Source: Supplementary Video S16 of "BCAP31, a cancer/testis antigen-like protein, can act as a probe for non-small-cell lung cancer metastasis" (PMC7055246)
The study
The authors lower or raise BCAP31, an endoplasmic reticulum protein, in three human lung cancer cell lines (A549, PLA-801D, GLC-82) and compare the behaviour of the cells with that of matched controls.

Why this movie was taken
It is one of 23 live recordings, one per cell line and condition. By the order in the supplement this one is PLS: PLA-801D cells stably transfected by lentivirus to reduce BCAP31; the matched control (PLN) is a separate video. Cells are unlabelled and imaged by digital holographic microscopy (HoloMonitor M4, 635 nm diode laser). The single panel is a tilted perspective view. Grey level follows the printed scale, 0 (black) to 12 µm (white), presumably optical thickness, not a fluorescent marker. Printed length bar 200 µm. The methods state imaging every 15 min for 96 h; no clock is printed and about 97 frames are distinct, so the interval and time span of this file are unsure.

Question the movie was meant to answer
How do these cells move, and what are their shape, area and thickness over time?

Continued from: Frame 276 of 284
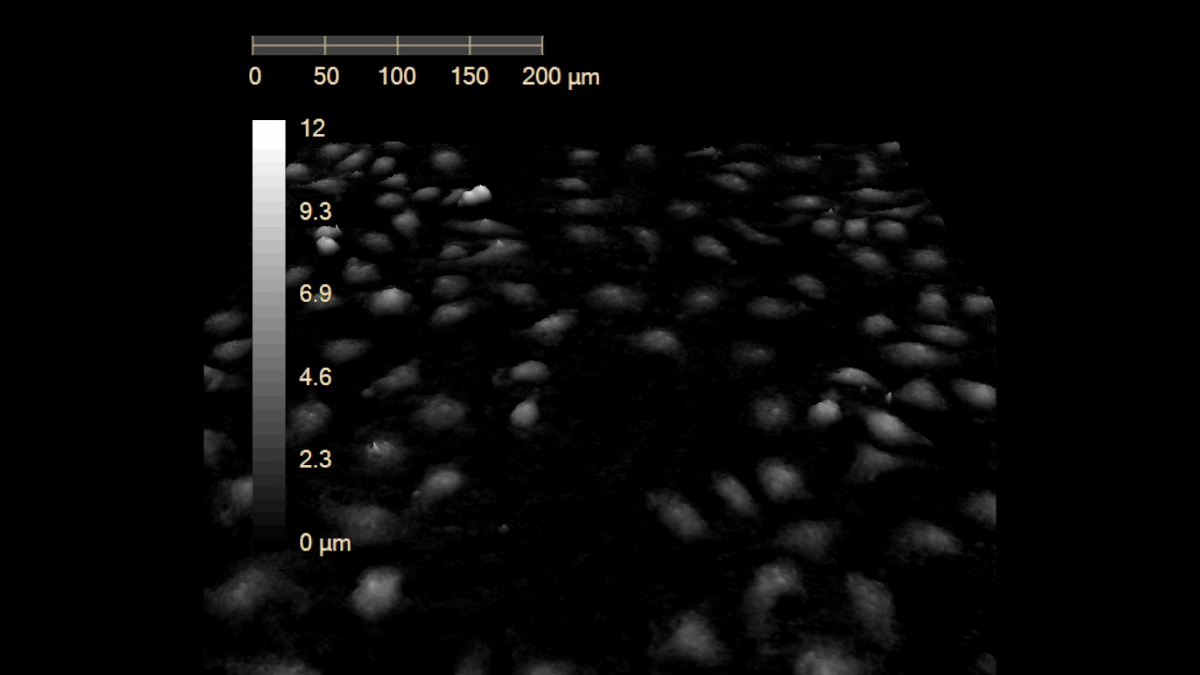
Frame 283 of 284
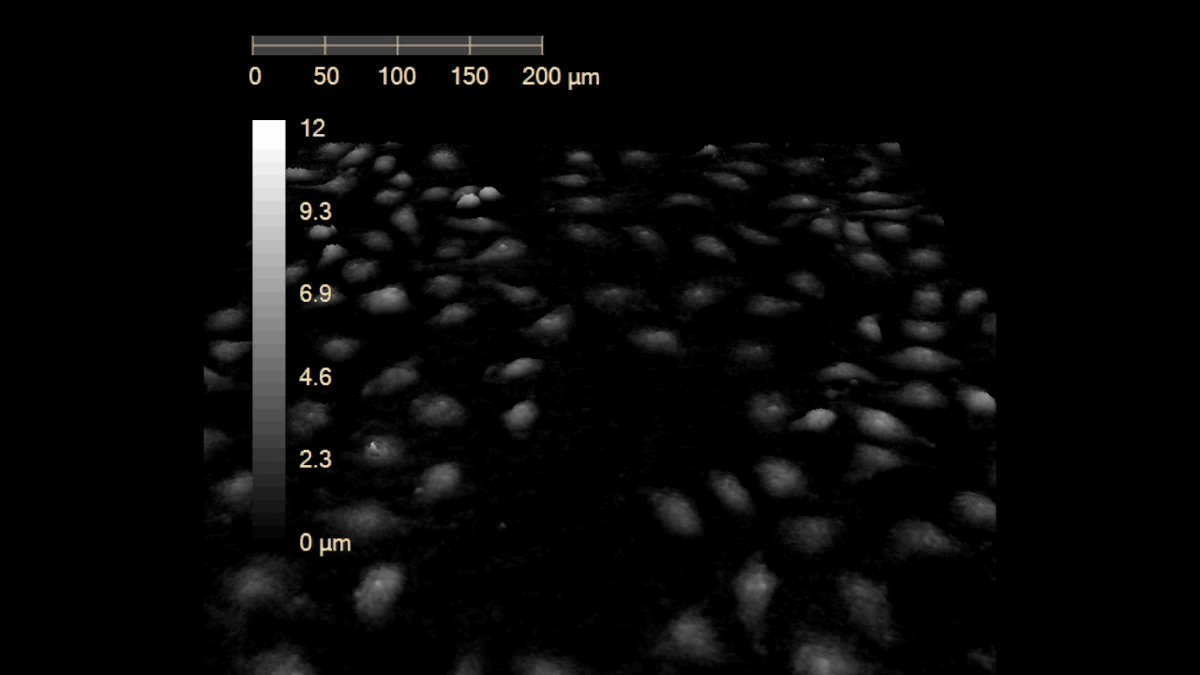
Cytokinesis finishes at the back left, confirming last note's suspicion: the two-lobed body is now two distinct, thick, touching daughters, one image later, or 15 minutes if that is the interval. The far-left pair leaves mitosis meanwhile. Its daughters separate and lose thickness, as expected if the cortex softens and adhesions re-form.

At front right, the domed daughter draws into a teardrop with a thin, pointed process directed away from its sister, probably a newly anchored end. The sister stays low, with a fine tail. The brighter of the two beads beside it disappears, leaving faint fragments, so it was either drawn back into a cell or flattened. The curved front cell straightens into a spindle tapered at both ends, so it has elongated, but sustained migration remains unproven.

To the end, these BCAP31-reduced cells divide, respread and remodel their adhesions, often with little net travel. Whether BCAP31 loss changes those rates requires PLN.

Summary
PLA-801D cells with reduced BCAP31 alternate between adhesive spreading, probably lamella extension balanced by myosin contraction, and mitotic rounding, when adhesion falls and the cortex stiffens. The file holds 48 distinct images, each shown for about six frames; at 15 minutes per image it would span about 12 hours, and all times depend on that. A sparse, mostly single-cell layer becomes visibly more crowded: a rough automatic count rises from about 50 to 85 cells in the clear part of the field, which includes some double counting and cells crossing the edges. At 15 minutes that growth would mean doubling in roughly 15 hours, quick enough that the true interval may be longer. About 30 divisions recur throughout: back and right by frame 48 (about 2 h), left and centre at frame 102 (4 h), back left at frames 114–126 (5 h), right and front right at frames 162–186 (7–8 h), centre at frame 210 (9 h), front right by frame 258 (11 h) and back left at frame 283 (12 h). The fully round stage is usually caught in one to three images (about 15–45 minutes); respreading takes from one image to more than two hours. Between divisions, cells arch, anchor tails and release them, sometimes leaving beads. Many reshape more than they travel, and the central substrate stays partly open. No clear death was seen, though small fragments and field edges limit that.

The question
The movie answers this partly. Movement is mostly local and intermittent: lamella extension, tail release and occasional short relocation (frames 72, 114, 138), while other cells stay almost in place. Shapes shift among low domes, crescents, spindles and balls (frames 126, 150, 186). Cells become compact and approach or reach the top of the thickness scale in mitosis, then daughters lose thickness and spread (frames 90–102, 162, 240–258). The tilted view and faint margins prevent reliable areas or speeds, and phase-derived thickness also depends on cell density. No trend in average thickness can be claimed. In A549 lung cancer cells, BCAP31 knockdown by others lowered proliferation and migration (PMC8960194). The PLN control video also shows rounding and cleavage within one or two images, and some sister pairs there stay thick and together much longer (one for about 17 images). Its field starts denser and more clustered, so one recording of each cannot show a BCAP31 effect.

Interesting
First, sister cells often respread at different rates, and spreading can reverse (frames 138, 150, 240). They may inherit unequal adhesion or cortical components, or meet different surroundings. I am confident of the asymmetry, not its cause. Paxillin and F-actin reporters, with sister pairs compared against PLN on uniform micropatterns, would test this.

Second, divisions look locally clustered (frames 48, 126, 174), but a rough permutation test on about 30 located divisions finds no more near-in-space, near-in-time pairs than chance. Shared ancestry or local conditions could still align a few cells; confidence in true clustering is low. Lineage tracking with a FUCCI reporter and untilted coordinates would settle it.

Third, some flat front-left cells stay nearly in place without dividing for the whole movie, while others divide and move. Over about 12 hours that is expected of ordinary interphase cells, so quiescence or senescence is only one possibility; one contains the suspected phase artefact. A compact cell left of centre likewise waited from the first frame to frame 204 before dividing. Longer tracking, EdU, Ki-67 and senescence-associated β-galactosidase staining, plus BCAP31 level per cell, would test it.

